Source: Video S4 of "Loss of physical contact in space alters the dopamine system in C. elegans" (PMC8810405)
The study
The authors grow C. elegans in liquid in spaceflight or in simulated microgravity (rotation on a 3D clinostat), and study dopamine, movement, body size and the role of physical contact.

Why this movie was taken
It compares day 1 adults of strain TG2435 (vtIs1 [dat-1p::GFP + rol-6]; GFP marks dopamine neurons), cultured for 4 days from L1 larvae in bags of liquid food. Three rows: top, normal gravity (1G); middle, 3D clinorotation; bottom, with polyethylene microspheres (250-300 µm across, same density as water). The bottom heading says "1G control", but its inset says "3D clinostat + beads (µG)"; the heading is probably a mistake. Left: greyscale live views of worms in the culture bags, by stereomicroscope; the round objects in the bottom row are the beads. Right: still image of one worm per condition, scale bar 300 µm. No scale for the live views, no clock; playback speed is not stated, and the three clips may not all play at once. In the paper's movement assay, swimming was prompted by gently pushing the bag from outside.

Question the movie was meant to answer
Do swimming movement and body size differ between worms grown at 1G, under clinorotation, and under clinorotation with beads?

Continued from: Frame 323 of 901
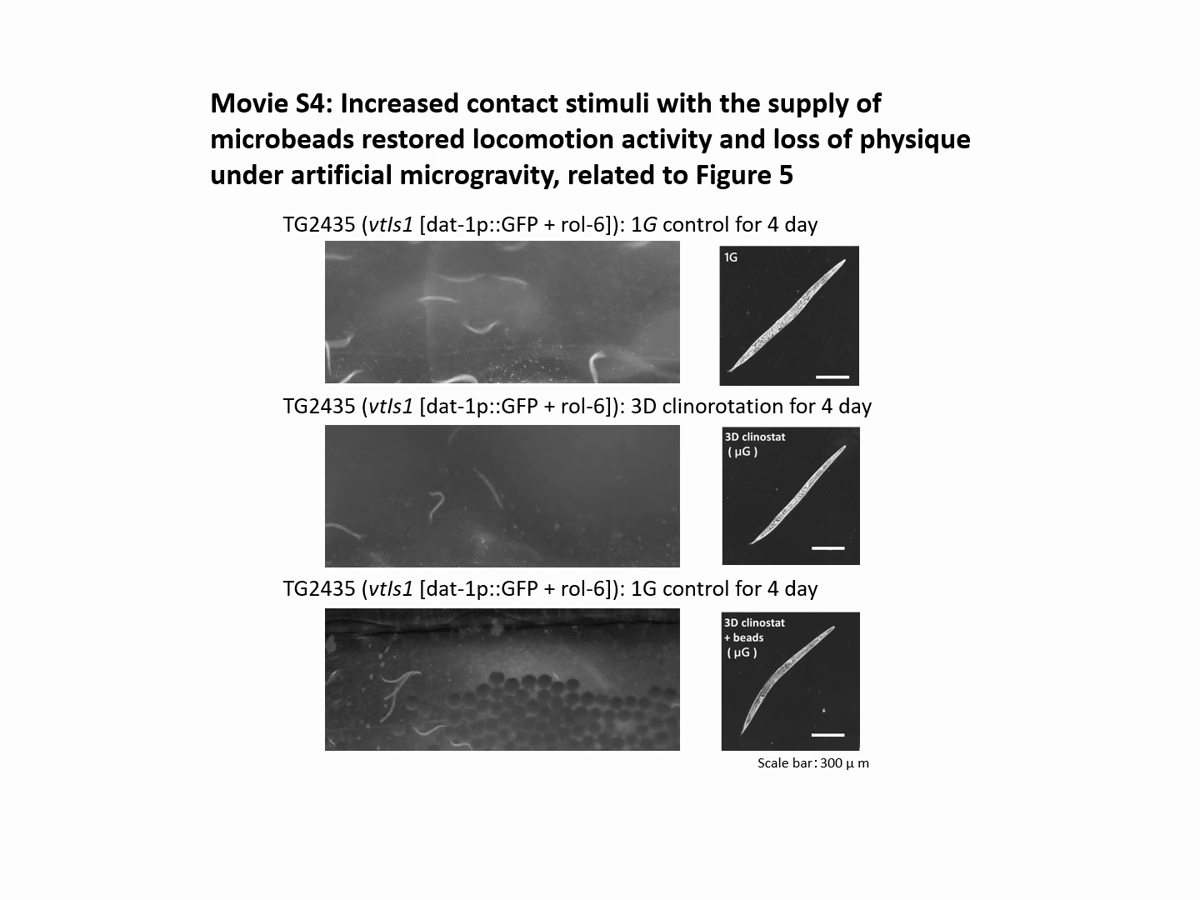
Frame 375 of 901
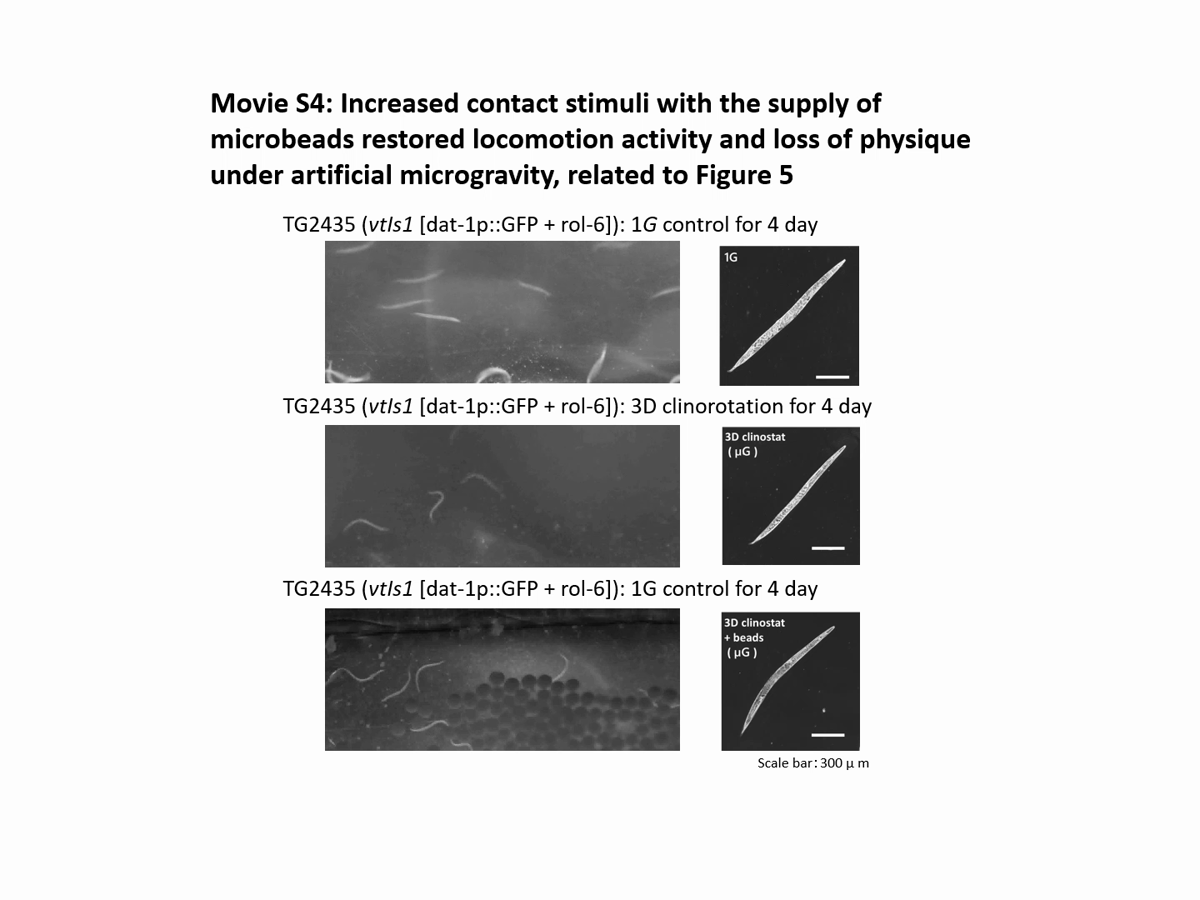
The hooked clinorotated worm stays locked in its question-mark posture for a third interval, so a brief pause now looks less likely than prolonged quiescence, sustained one-sided contraction or a stiff, twisted or unhealthy body. Its motor state does not represent its group: the neighbour alternates repeatedly between arched and nearly straight, and the newcomer moves farther into view, turning its U into a low arch. Both show that rhythmic drive survives clinorotation.

With beads, a worm emerges from the edge of the bed and bends from a short curve into a hook just above the spheres. This is the clearest sign so far that worms move among or against the beads, where cuticle touch receptors would probably be stimulated. The overlapping worms cross again and separate into S-shapes, still undulating.

At 1G, one worm opens from a deep U to nearly straight and then barely bends, while those near the lower edge keep bending and straightening. Activity thus varies within each group as well as between them.

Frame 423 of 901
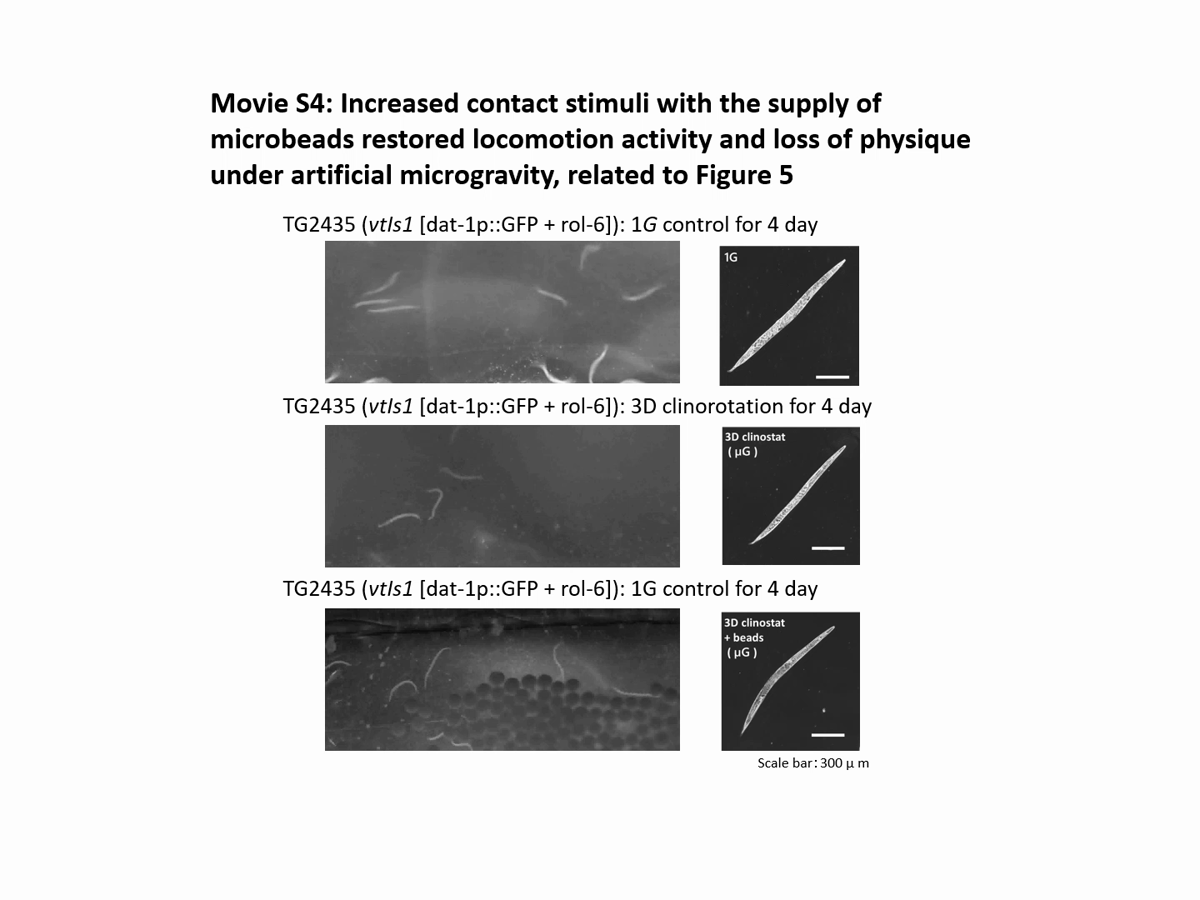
A bead-reared worm pushes out from among the spheres at the far end of the bed and visibly lifts one of them, by about a sixth of its diameter, roughly 45 µm. The bead stays raised and only slowly starts to settle, as a sphere of nearly the liquid's density should. This is direct evidence that worms and beads exchange force, so cuticle touch receptors must be pressed here, although no dopaminergic response is visible. The worm standing in the bed's upper edge swings its free end between opposite curves while its other end stays held between spheres.

Two clinorotated worms run their swimming circuit steadily. The newcomer beats about every ten frames and advances nearly a body length until it reaches the hooked worm, while the worm on the other side flattens and re-arches at the same pace and keeps travelling. The hooked worm keeps its question-mark shape for a fourth interval, so shared liquid and rearing cannot explain that posture.

At 1G, a worm near the lower edge reverses from a deep arch to a deep C and then opens, while its upper neighbours bend together only moderately.

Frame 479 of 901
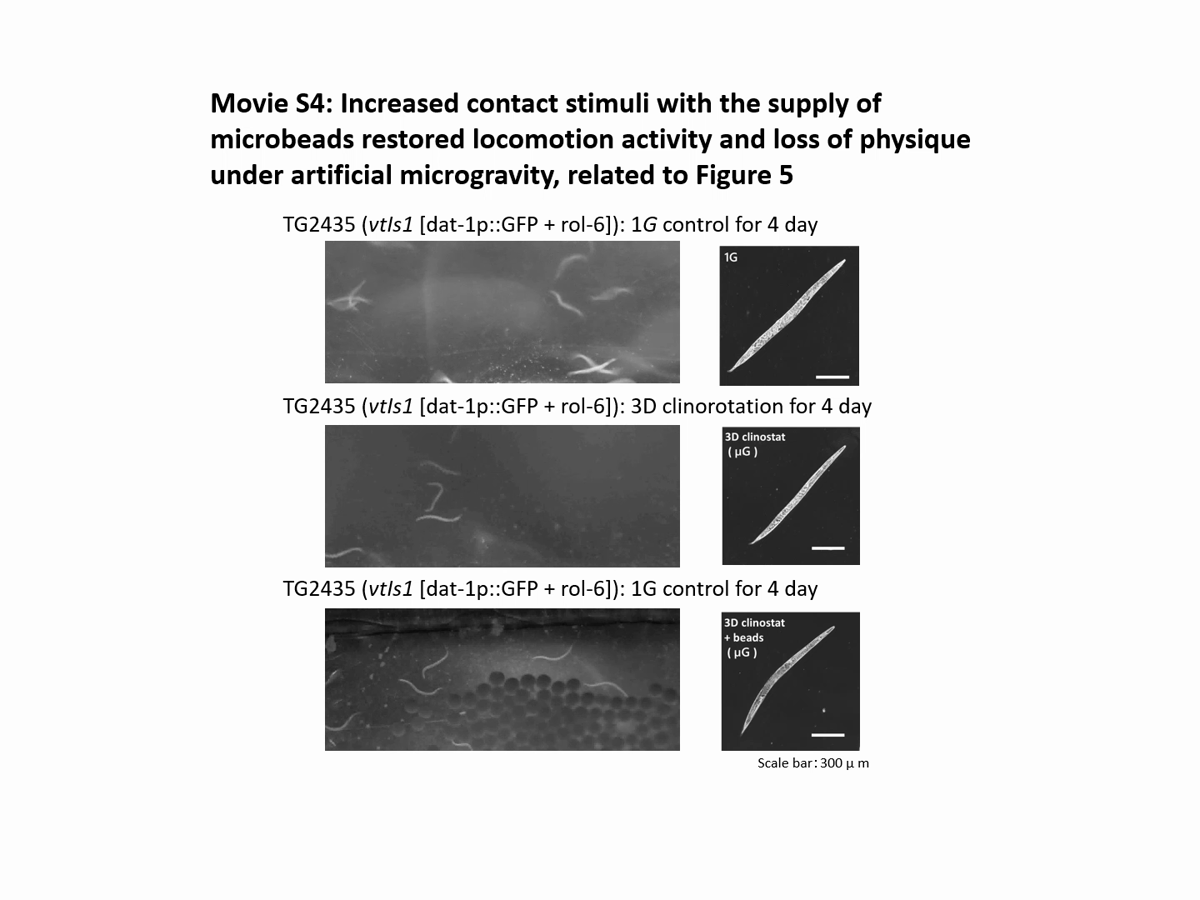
The hooked clinorotated worm does not resume swimming even when the newcomer passes beneath it and overlaps or meets its lower end. The newcomer keeps beating about every ten frames with deep U-shapes and arches, and as it goes by, the hooked worm is shifted by about a tenth of its length. Contact or the flow from those strokes therefore reached it, so the two probably lay at similar depths, yet no stroke followed. That favours a strongly depressed drive or a stiff, twisted body over light rest, for a fifth interval. The newcomer's travel shows that clinorotated worms can make deep, propulsive strokes. Another worm swims in at the lower edge.

At 1G, two worms near the lower edge converge, curl around each other and end crossed, and a trio also bends and crosses. Crowding probably gives these worms frequent touch without beads.

With beads, the worm held at the top of the bed works its last part free of the spheres and ends as an S in open liquid, still bending, so it was not trapped there and keeps undulating without that contact.

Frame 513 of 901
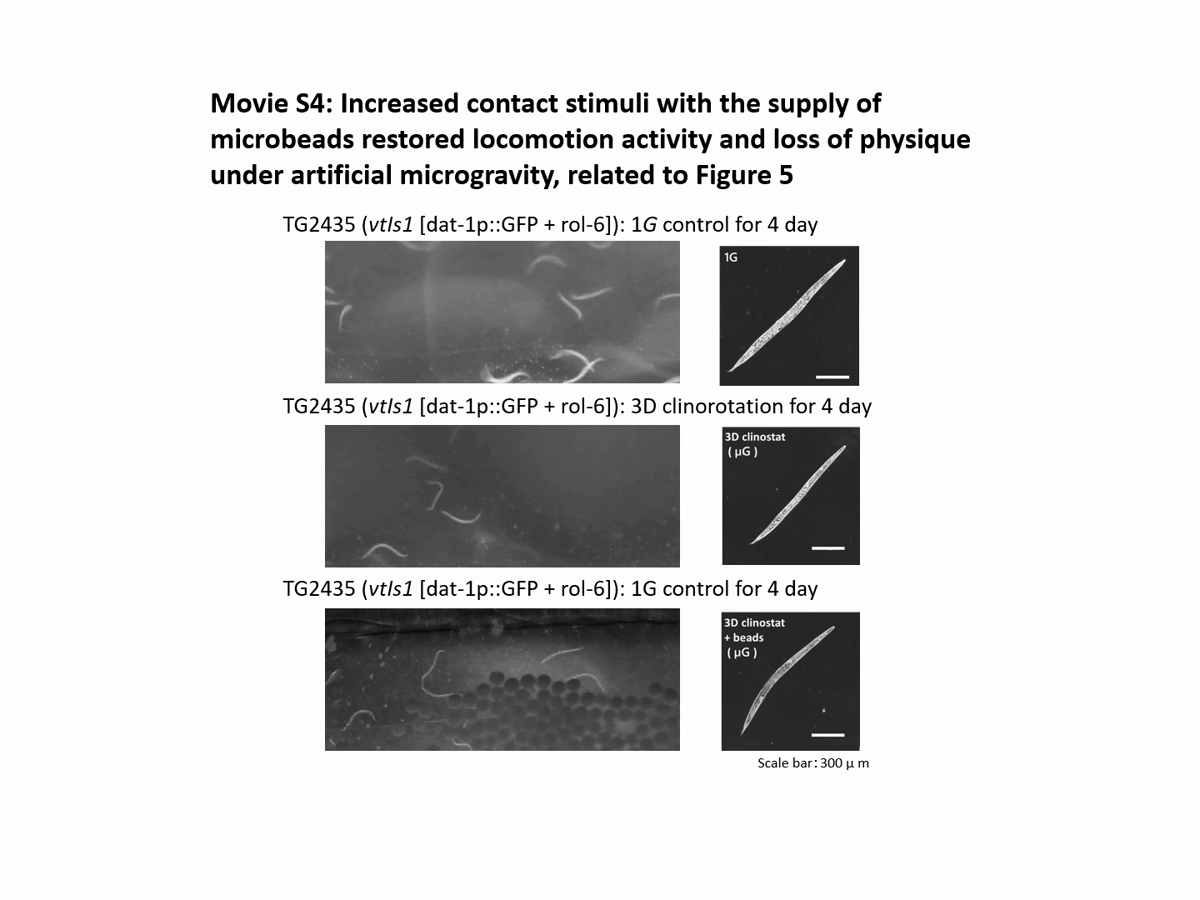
The newcomer swims clear of the hooked clinorotated worm, which still does not restart its rhythm and keeps its question-mark shape for a sixth interval. The newcomer completes about three cycles while advancing about half a body length. The hooked worm shifts only a little further and is not reshaped, so the passing stroke nudged it without waking its motor circuit. The worm that entered at the lower edge moves fully into view with the same ten-frame cycle, as does the faint swimmer above. Three clinorotated worms are thus beating at one pace, with motor circuit and muscle producing alternating, propulsive strokes.

At 1G, the crossed pair repeatedly curls into a ring and reopens into an X, so each worm keeps reversing its curvature while the other lies against or across it. The trio disperses.

With beads, the worm beside the bed passes from S to a deep C, while the worm freed from the bed swings between U, arch and nearly straight. Deep bending continues in slim bodies without obvious bead contact.

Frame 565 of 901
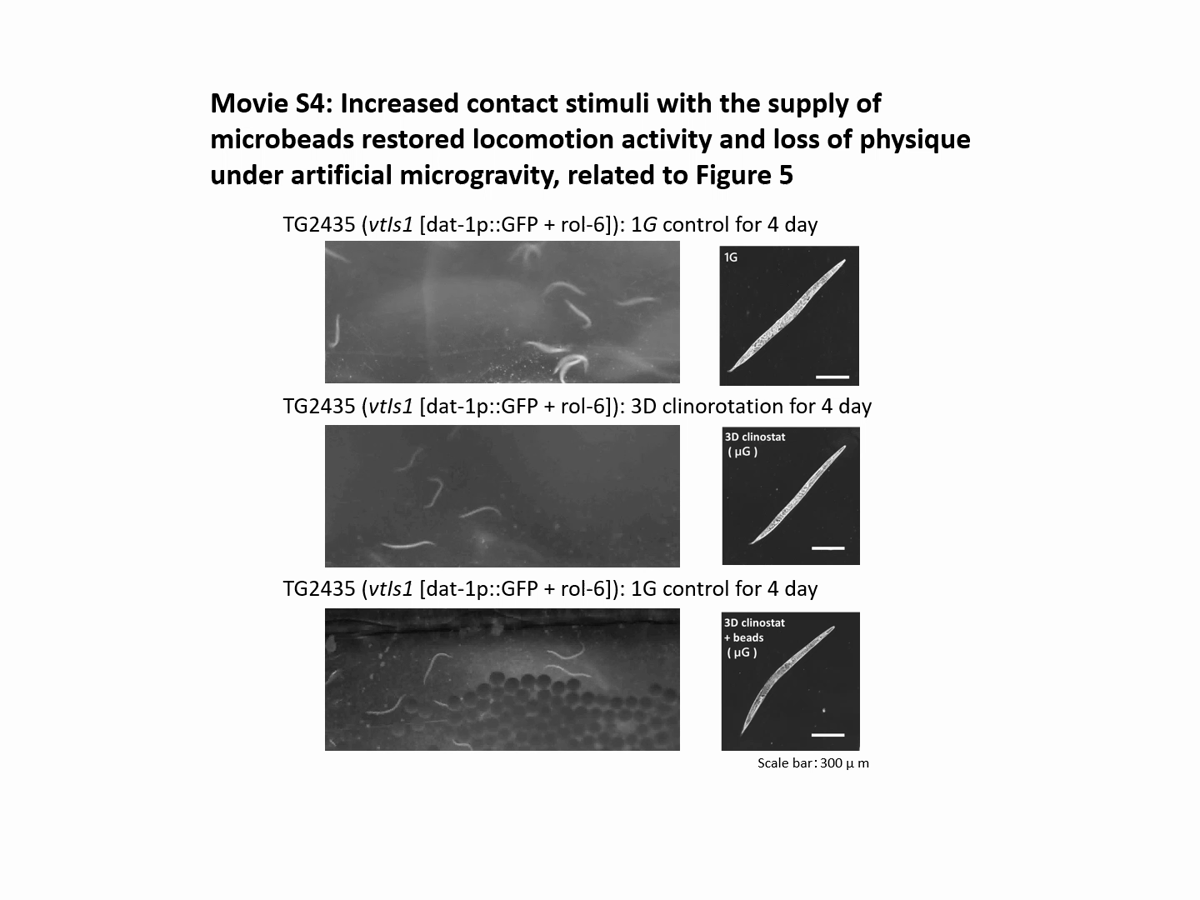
All three clinorotated swimmers break their regular rhythm within about ten frames of each other. The newcomer glides nearly straight for several frames and then beats more slowly than before. The lower worm freezes in an S, makes about two slow reversals, and stops again in a shallow bend. The upper worm folds into a closed loop and comes out of it on a new heading, a deep turn made by strong one-sided contraction. A shared stimulus such as a tap on the bag could synchronise this, but the bag does not visibly move, and chance is possible. The hooked worm keeps its question-mark shape for a seventh interval.

At 1G, the tangled pair passes from an X through a ring and a shared curve into a compact hook, and a worm above them goes from a C to nearly straight and back to a curve.

With beads, two slim worms lie side by side above the bed; the lower one beats, but the upper one almost stops, holding a shallow S for about five stroke periods. The former deep C near the bed also becomes slow. Sluggish spells therefore occur with beads too.

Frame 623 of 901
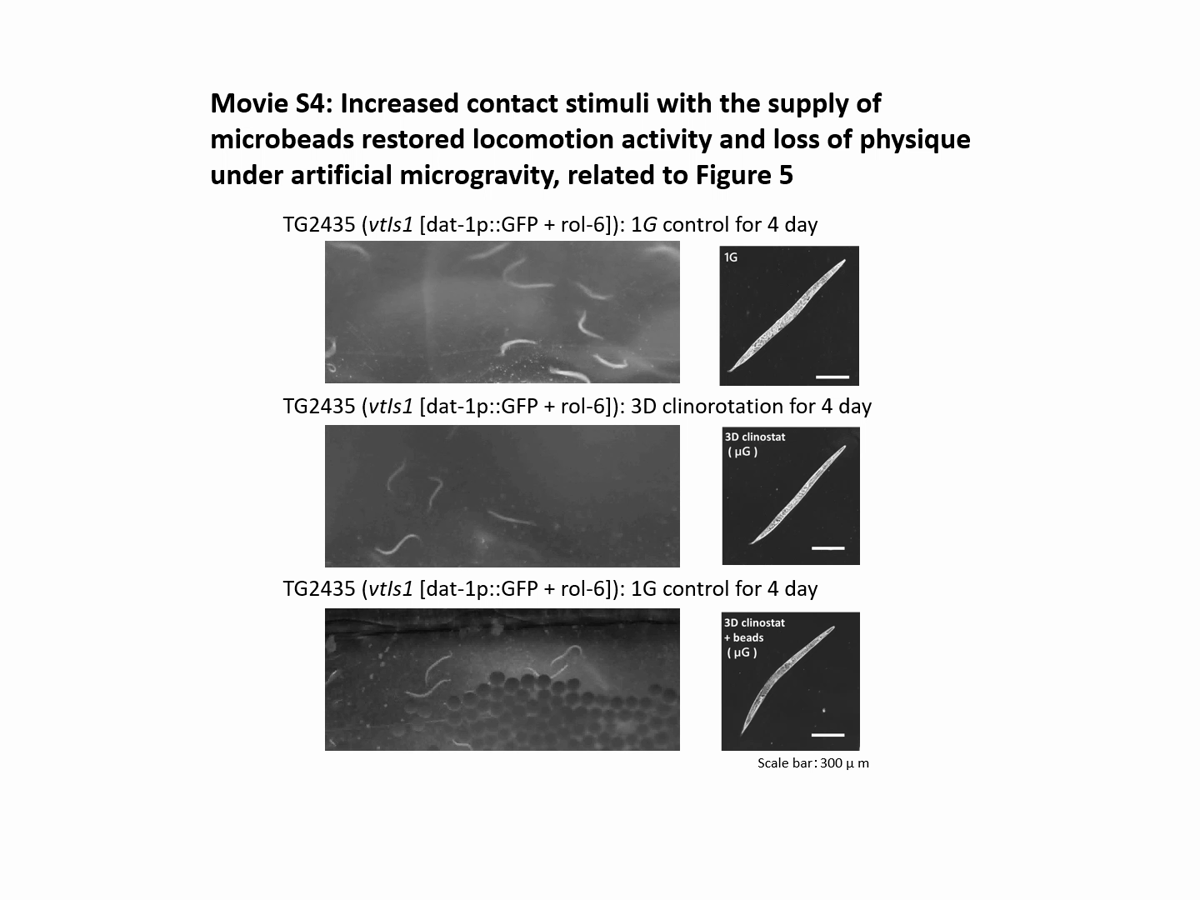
The lower clinorotated worm makes one slow, deep cycle that looks like a turn: it goes from its held bend through an S to a humped arch, then into a U that it keeps for about twenty-five frames, and back to an S, while backing up slightly. Its circuit hands contraction from side to side, but at about a fifth of its earlier pace. The upper worm, now on its new heading, has resumed cycles of about ten frames, and the newcomer also beats, a little less regularly. Slow and fast states thus alternate within single animals. The hooked worm keeps its question-mark shape for an eighth interval.

At 1G, the tangled pair uncrosses while bending, and the worm beside it beats evenly about every nine or ten frames, the same number of frames as the regular clinorotated swimmer.

With beads, the paired worms meet and overlap. The upper one again moves little, its far end bent over into a hook, while the lower one keeps beating and slides beneath it toward the bed. Contact from a neighbour thus did not rouse it at once, and two others come together beside the bed.

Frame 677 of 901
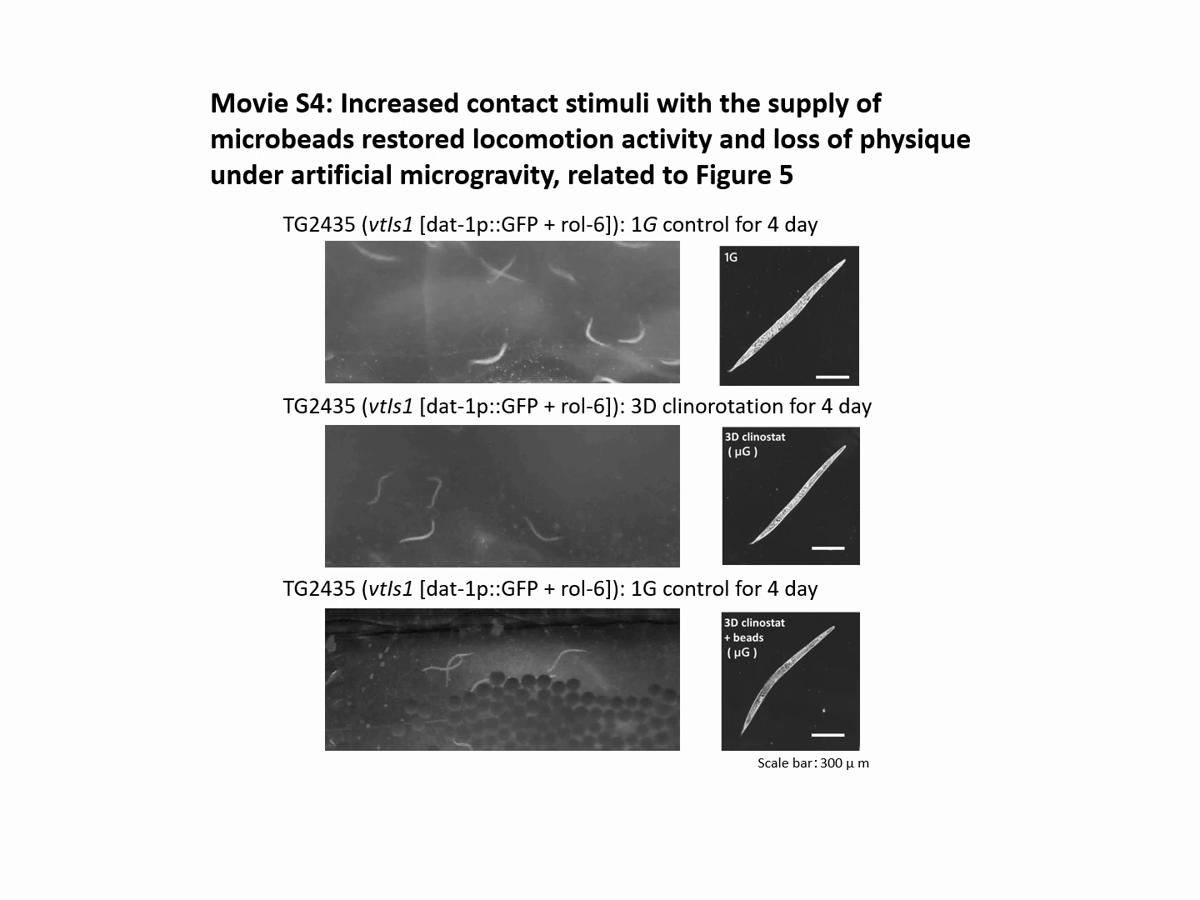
Three clinorotated worms have their swim oscillators running, so rhythm generation survives this rearing. The lower worm leaves its slow turn and again swings through arch and deep U, moving forward by half a body length. The newcomer beats with one pause of about eight frames in a straight posture and gains more than half a length. The upper worm repeats its cycle about every ten frames and also travels. Only the hooked worm stays out of this rhythm, holding its shape for a ninth interval.

At 1G, a stout worm beats steadily between arch and U at a similar number of frames per cycle. Two neighbours converge and end as adjacent U-shapes, and two others form an X, again offering possible contact without beads.

With beads, two slim worms briefly form a ring-like outline, lie side by side, then cross, and another threads up at the edge of the spheres. The long-slow worm above the bed keeps its hooked end for most of this interval and then opens into an S. Since clinorotated worms without beads cycle at least as regularly here, these moments cannot demonstrate rescue by touch or dopamine.

